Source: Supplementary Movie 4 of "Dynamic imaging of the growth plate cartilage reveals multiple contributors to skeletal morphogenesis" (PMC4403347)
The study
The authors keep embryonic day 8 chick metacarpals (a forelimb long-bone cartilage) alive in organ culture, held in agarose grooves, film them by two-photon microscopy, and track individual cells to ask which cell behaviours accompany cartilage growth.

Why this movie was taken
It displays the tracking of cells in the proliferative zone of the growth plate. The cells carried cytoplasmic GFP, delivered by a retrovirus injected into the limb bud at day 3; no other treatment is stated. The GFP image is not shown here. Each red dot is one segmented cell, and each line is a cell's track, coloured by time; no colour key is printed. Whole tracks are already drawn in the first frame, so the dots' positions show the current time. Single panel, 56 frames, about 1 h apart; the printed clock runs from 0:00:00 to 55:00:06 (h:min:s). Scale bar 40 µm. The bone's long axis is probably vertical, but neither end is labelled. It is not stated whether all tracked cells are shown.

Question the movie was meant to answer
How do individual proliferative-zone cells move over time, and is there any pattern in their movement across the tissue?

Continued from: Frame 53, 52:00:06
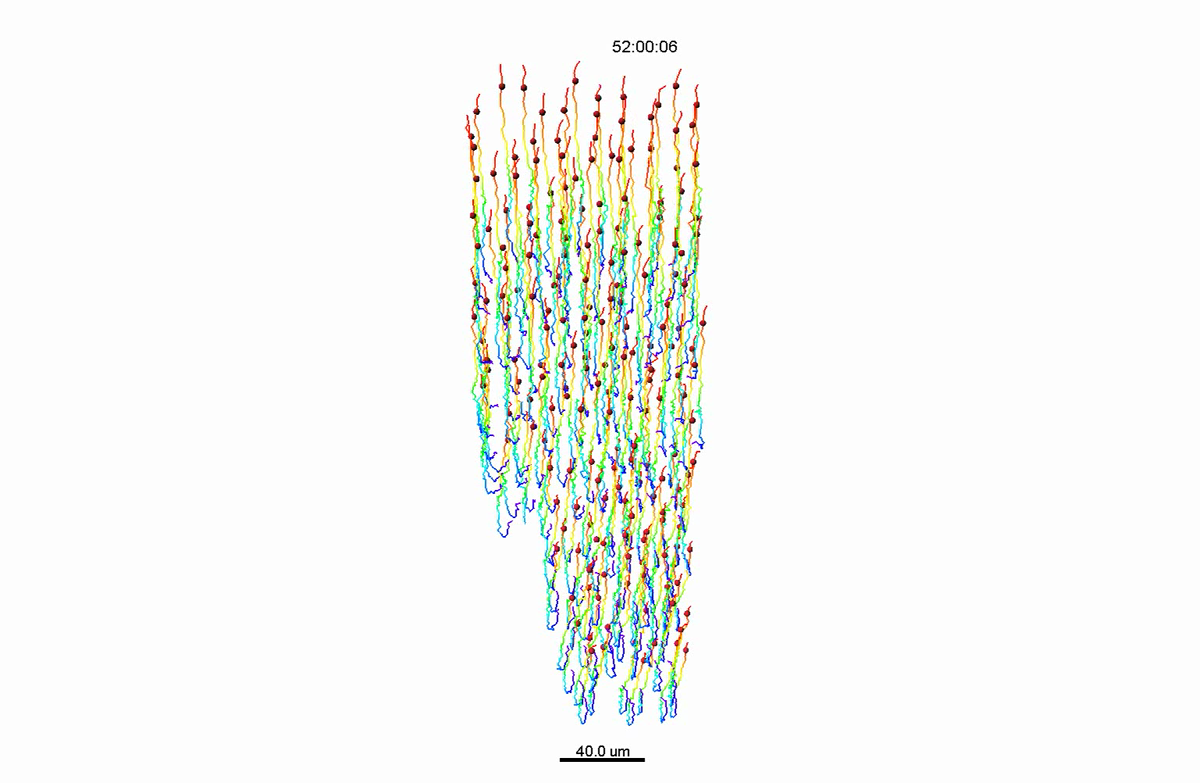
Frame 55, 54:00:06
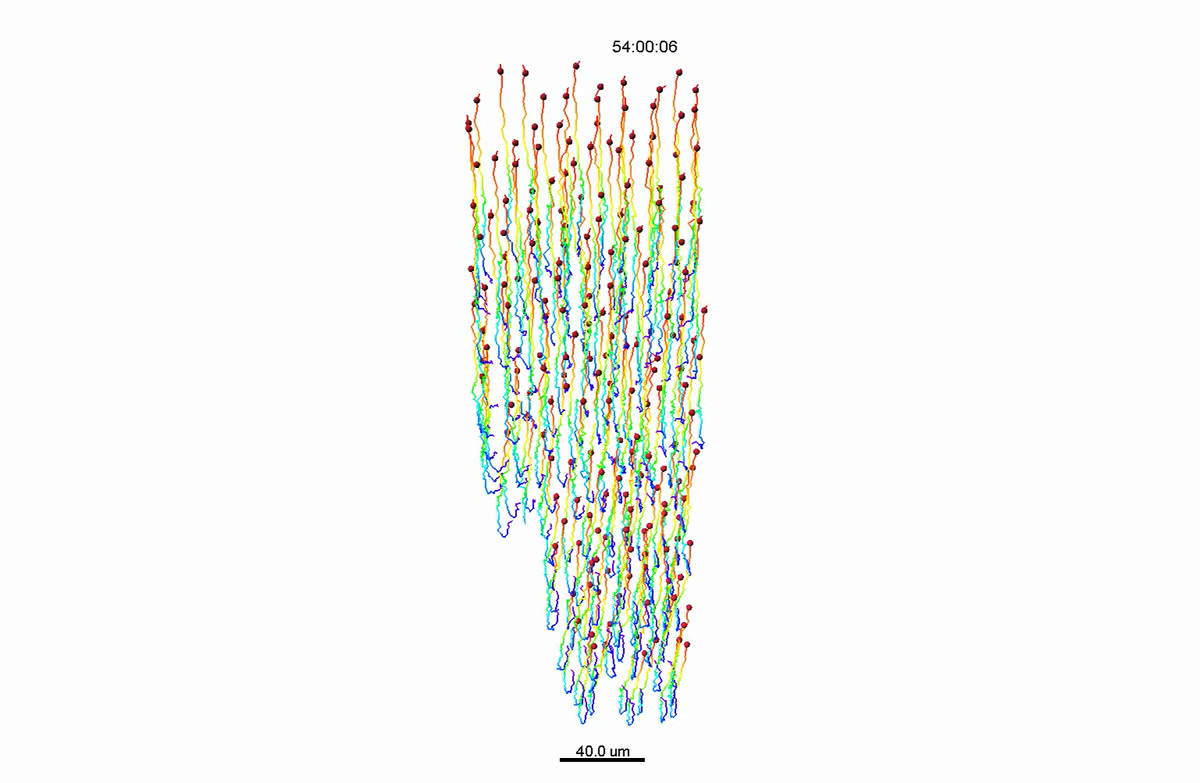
The cartilage holds its faster lengthening, carrying its chondrocytes apart in order. Over these two hours, upper cells rise about 6 to 7 µm, mid-block cells mostly 4 to 5.5 µm and lower-edge cells about 2 to 3 µm, with both hours contributing. The stretch of 4 to 5 µm is about 0.9% per hour, similar to the previous two hours, and the lower edge no longer quickens, so the extra travel at the top comes from inside the block.

The block is now about 275 to 280 µm long, roughly a third more than at the start, and about 110 µm wide. Of the 10 to 15% gained in width, about two-thirds came in the first eleven hours, with a slight further spread lately. Early two-way spreading thus gave way to mainly lengthwise growth, consistent with initial swelling followed by directed matrix deposition or cell enlargement, though the groove could restrain the flanks.

The movement pattern is therefore collective: a cell's travel depends mainly on its position along the axis, with little independent wandering. Positions alone cannot apportion the growth among cell behaviours.

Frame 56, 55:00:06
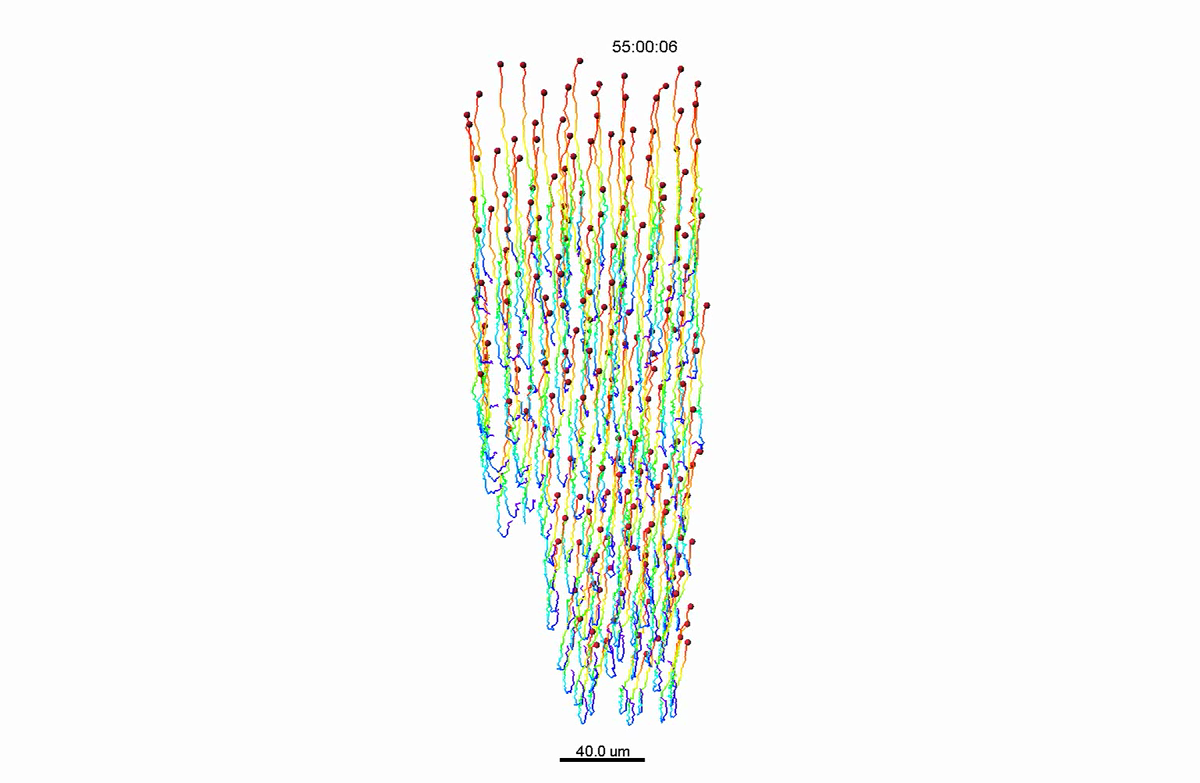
The cartilage is still lengthening when the film ends, so its growth has not reached a plateau by 55 hours. In this last hour, most upper chondrocytes rise about 2 to 4 µm, mid-block cells about 2 µm and lower-edge cells about 1 µm. The roughly 2 µm of stretch is about 0.9% per hour, as in the two hours before, and there is no clear widening within this single hour.

The traceable cells now sit at the ends of their drawn paths, so the steeper upper travel those paths forecast has arrived, graded along the axis. Rigid slippage could add to the shared rise, but not to this gradient. The block has lengthened by about a third overall through early two-way spreading, a lull, then renewed lengthwise expansion. The middle and upper parts stretched most and the lowest third least.

Proliferative cells are thus mainly passengers in growing tissue, with travel accumulating along the axis. Matrix deposition and cell enlargement probably drive it, with division supplying cells; measuring cell volume, matrix and division would be needed to apportion them.

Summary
Proliferative chondrocytes behave mainly as passengers in an expanding matrix: each level of cartilage adds a little length and pushes the cells beyond it. For about 7 h the block spread almost equally along and across the axis, about 1.2% per hour each way, its ends moving in opposite directions. Widening then nearly stopped and a shared upward drift began; by 14 h all levels rose, the upper ones fastest. Elongation fell smoothly, to about 0.65% per hour at 11–14 h, just under 0.5% at 14–17 h and 0.2% in a lull around 20–35 h. It recovered from about 38–42 h to 0.6–0.7% and reached 0.8–0.9% per hour in the last five hours, with no plateau. The block grew from about 210 to 280 µm, roughly a third, but widened only 10–15%, two-thirds of it by 11 h. Matrix deposition and cell enlargement probably drive this, with division supplying cells, but positions alone cannot show it. A later paper reports that two-photon work on bird metacarpals reached that conclusion (PMC6037772). Creep of the explant or expansion below the block may add shared travel.

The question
Cells move collectively along nearly parallel, lengthwise paths with small sideways jitter, and their displacement grows with position along the axis. Between 0 and 55 h, the uppermost cells gain about 90 µm, whereas those near the lower edge gain only about 25 µm. The gradient persists while speed changes, and traceable neighbours mostly keep their order. It is not perfectly even: the lowest third stretches about 25%, the middle over 40%. Slippage could add equal motion but cannot create the gradient. In mouse ulna explants, too, displacement rises with distance from the fixed shaft (PMC6037772). The movie answers clearly how tracked cells move and that a pattern exists. It answers only partly what the pattern means, because shape, division, matrix, depth, bone-end identity and untracked cells are not visible.

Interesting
1. Growth slows until about 20–35 h, then recovers beyond its mid-film rate. This could reflect culture adaptation, changing matrix synthesis or resistance in the agarose. I am confident of the rate change, but not of its cause. Replicate explants in grooves of different stiffness, with pulse-labelled matrix, would test it.

2. Early two-way spreading gives way to mainly lengthwise growth, with a fairly sharp drop in widening near 7 h. Osmotic swelling of aggrecan may precede directed growth. I am confident of the shift, though a change in the explant's seating at the same hour, or restraint by the groove, may contribute. Changing medium osmolarity, filming unconfined explants and measuring depth would separate these.

3. The block lengthens without narrowing, and traceable cells largely keep their order. Convergence of cells toward the midline therefore seems unlikely to supply most of the length. The paper's companion film of dividing cells (Supplementary Movie 6) fits this: eight cells divide across the axis, and all daughter pairs still lie mostly side by side at 55 h, some about 40 h after dividing. Intercalation in this tissue is reported to need more than 48 h (PMC5634781), so slower rearrangement could still matter. I am moderately confident, since crowded tracks may hide exchanges and depth is unseen. Membrane-labelled clones imaged in three dimensions, with cell volume and spacing measured, would test it.

